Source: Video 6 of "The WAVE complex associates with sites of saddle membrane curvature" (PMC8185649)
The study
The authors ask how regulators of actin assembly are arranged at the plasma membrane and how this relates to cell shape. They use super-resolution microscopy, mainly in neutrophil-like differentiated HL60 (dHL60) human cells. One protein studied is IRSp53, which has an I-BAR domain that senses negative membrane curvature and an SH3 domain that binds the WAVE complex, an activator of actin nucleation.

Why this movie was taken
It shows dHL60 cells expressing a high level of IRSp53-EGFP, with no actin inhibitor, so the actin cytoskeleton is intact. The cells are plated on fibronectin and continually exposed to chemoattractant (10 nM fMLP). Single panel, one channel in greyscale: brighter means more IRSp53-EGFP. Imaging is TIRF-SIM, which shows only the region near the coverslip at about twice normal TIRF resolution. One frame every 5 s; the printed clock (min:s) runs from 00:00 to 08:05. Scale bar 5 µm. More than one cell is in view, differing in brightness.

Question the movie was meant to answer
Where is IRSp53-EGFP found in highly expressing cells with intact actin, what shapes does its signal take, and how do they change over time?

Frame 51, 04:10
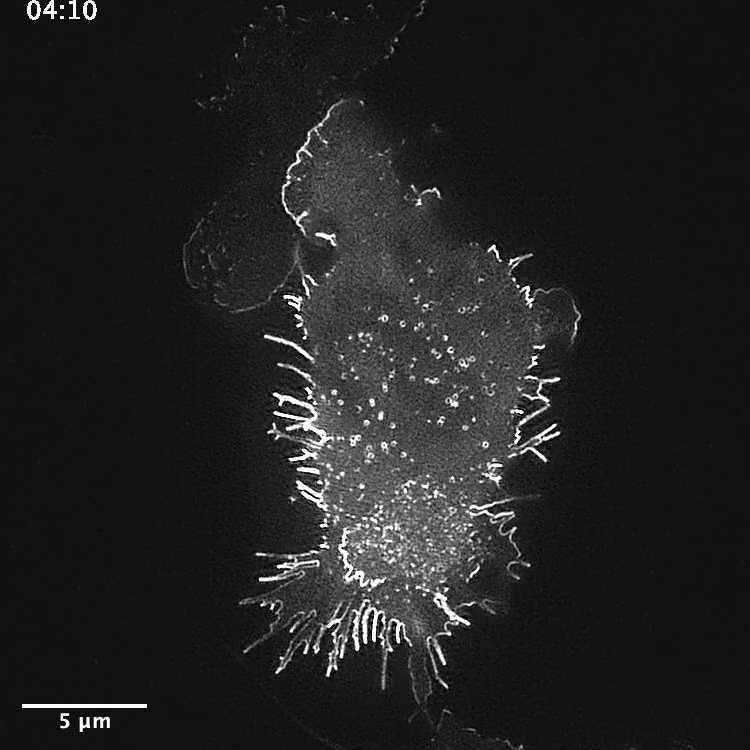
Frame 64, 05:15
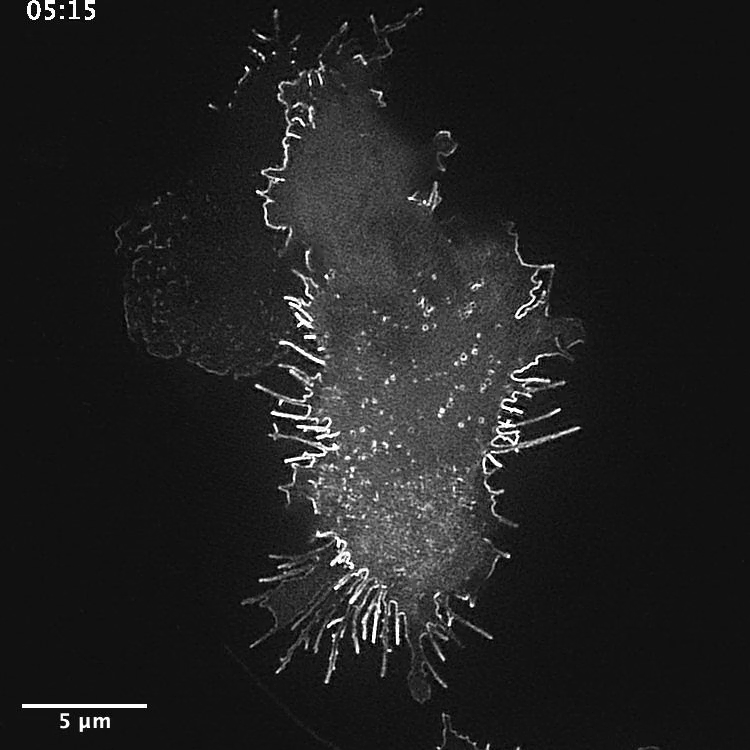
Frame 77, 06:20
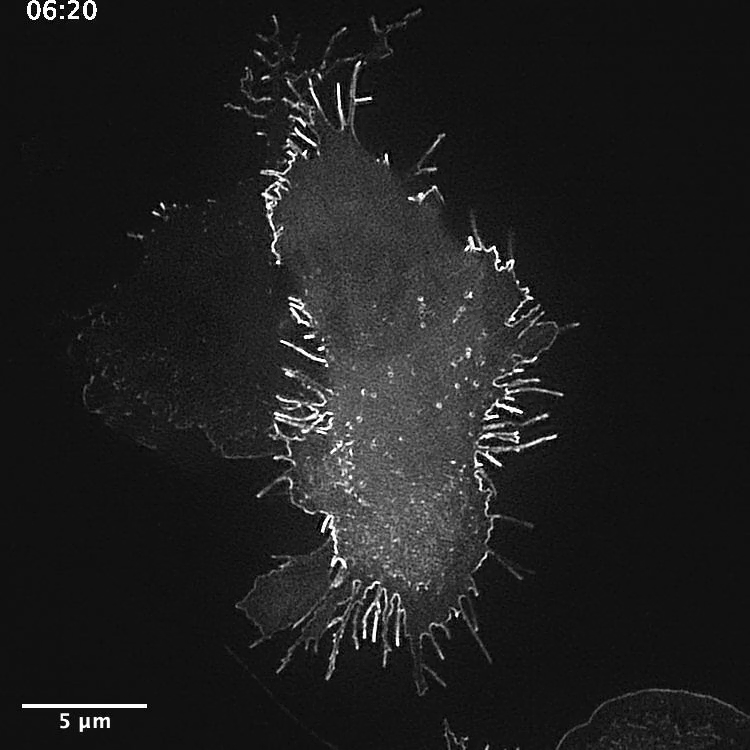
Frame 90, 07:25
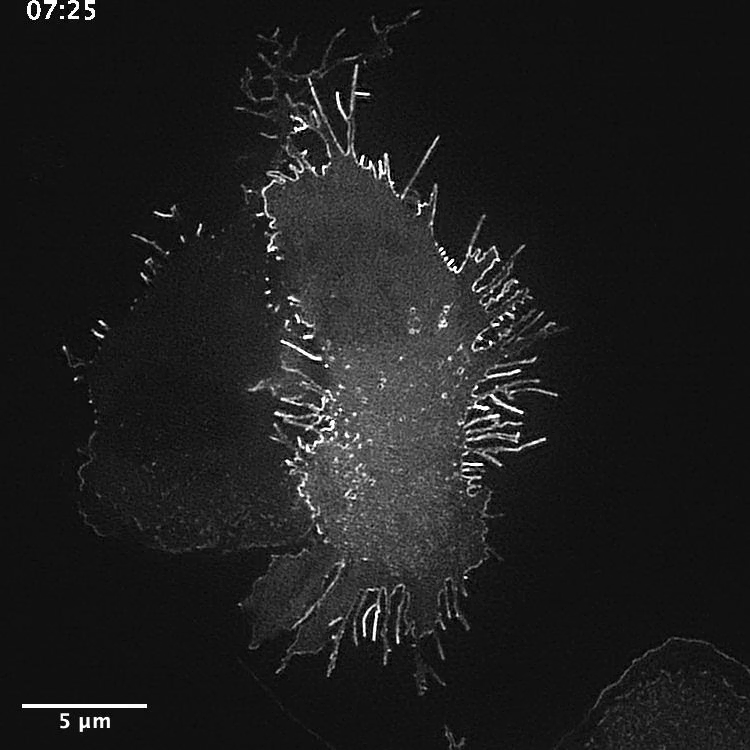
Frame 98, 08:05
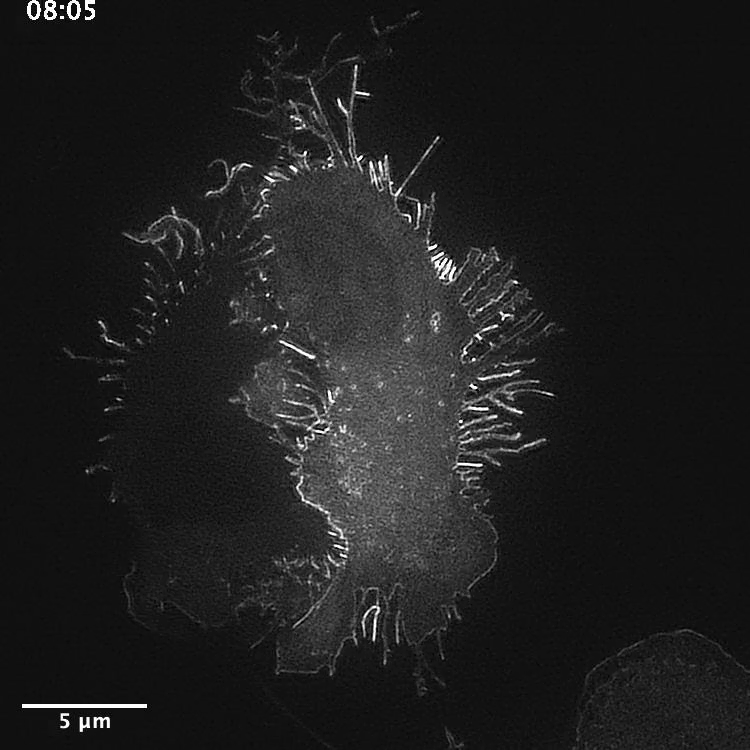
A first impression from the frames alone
The far lobe stays free of rings through protrusion, stall and retraction. Seen: the lobe that fills by 03:50 shows no clear rings while advancing (to about 05:15), while its rim kinks, or while it retracts into spikes (05:35 onward). The mid-body of the same cell keeps some rings. Inference: neither membrane age of several minutes nor local retraction is enough to make rings, which weakens the simple idea that rings form wherever actin push wanes. An additional regional factor may be needed, such as adhesion or clathrin-type sites, a height gap, lipid composition or cortex type, or a window that closed after the early cell-wide onset.

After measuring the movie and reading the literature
A new cell lobe forms no curvature rings
In one lobe of one white-blood-cell-like cell, small rings of the protein IRSp53 were not seen for over four minutes of advance, stall and partial retraction, while new IRSp53 spots kept appearing a few micrometres away in the same cell; why is untested.

What cannot be tested comes first. This movie has one channel and one such lobe, so membrane height, actin, active Rac and WAVE are unknown, and no other movie opened (0 of 4) shows an IRSp53 ring field with intact actin. The cause is therefore open.

What is seen is clear. Neutrophil-like cells with much IRSp53 make rings on their lower membrane. One lobe advances until about 05:00-05:15, stalls, and its tip withdraws some 2.7 µm. Rings are plain in the body and absent inside the lobe. More than half a micrometre inside the mask there were 3 spots in 384 µm²·frames, none ring-like, against 2042 in 2124 in the body. The contrast survives four thresholds. Rings pasted into the lobe were found 97-100% of the time at normal contrast, but only 35-49% at about a third. At equal background (64-70) the lobe had no spots and the body about 1 per µm².

Had the cell stopped making rings? No. Spots kept arising in the body to frame 90. Its rates predict about 12 births in the lobe; two tracks appeared, both at the rim. This counts spots and assumes independence in one cell.

Some measurements went the other way. Dimmer parts of the lobe and its rim do hold detections, 45 in all, which by position and eye are edge fragments. Fine texture is 3-10% lower in the lobe and one side has no sharp edge, so a small gap from the glass is possible. The neighbouring strip of older body also lost spots, then partly regained them; too few tracks exist to separate loss from flow.

The first reader's logic holds in part: in this lobe, about four minutes of contact and tip withdrawal were not sufficient for rings. It does not refute an actin-based rule, because actin in the lobe interior was never seen, and the age of body membrane is unknown.

A regional restriction is the best reading, and the paper already offers one for WAVE rings: they need Rho-family GTPases, broadly overlap active Rac, and occupy part of the cell. IRSp53 rings depend on WAVE. Fig. S4A shows this cell with the young lobe, without comment. The nearest other paper opened places IRSp53 at endocytic sites, without rings. What is new is one ring-free lobe in a cell with intact actin: a modest, unreplicated case of a known kind.

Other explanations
- Height gap or optics, about 20%, untested directly. For: right side diffuse and rimless, dark ovals late, texture 3-10% lower. Against: sharp left rim, and at equal brightness the lobe has 0 against about 1 spot per µm². Brightness may include cytosol, so this does not exclude a gap.
- New membrane needs more than about 4 min, about 10%. Body membrane age is unknown (already spread at 00:00; spots rise only after about 01:20), so no age-matched comparison is possible.
- Ring-forming window closed, about 5%: body births continue.
- Missed weak rings, about 5%: half of rings at about a third of normal contrast would be missed.
- Adhesion, lipids, clathrin sites, contact with the dim neighbour: untested. The paper reports no significant WAVE-ring/clathrin colocalisation.

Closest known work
- PMC8185649 (opened; source, nearest): same rings, and regional, Rac-linked WAVE rings in actin-inhibited cells. Left as new: a protruding then retracting lobe without IRSp53 rings with intact actin, seen once.
- PMC5943408 (opened, passages): IRSp53 recruited to and needed for CLIC/GEEC endocytic sites; says these carriers form at the leading edge of migrating cells. No rings; would predict spots at a front, unlike this lobe.
- PMC4712783 (not opened, abstract opening): GRAF1/Cdc42 membrane turnover at the leading edge; different protein.
- PMC4634128 (not opened, abstract): I-BAR curvature sorting in vitro; no cell regions.
- PMC6926487 (not opened, abstract): front-rear restriction of active Rac in Dictyostelium.

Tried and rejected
- First mask included rim and spikes: lobe 0.17-0.44 per µm², body 1.03-1.20. Replaced by checks.
- A labelling bug emptied most masks; not used.
- Strict ring-shape score too insensitive to carry the claim.
- Spread of the ring-poor zone into older body, weakened: y 225-265 fell from 0.49 (f38-47, only 3 µm²) to 0.00-0.02; y 265-300 fell from 0.62-0.63 to 0.13 (f84-91) but rose to 0.32 in f92-98. Spots moved slowly (about 0.1-0.2 µm/min median in y 265-340), but strip tracks number only 2-3 per block, so loss and flow cannot be separated.
- Lower-left sheet as a second example: looks ring-free but dim (background 38-43), no detection test, so not counted.
- Closed window and plain dimness largely rejected. No duplicated frames (minimum difference 5.4).
- Searches 34 and 35 found no report of ring-free lobes.

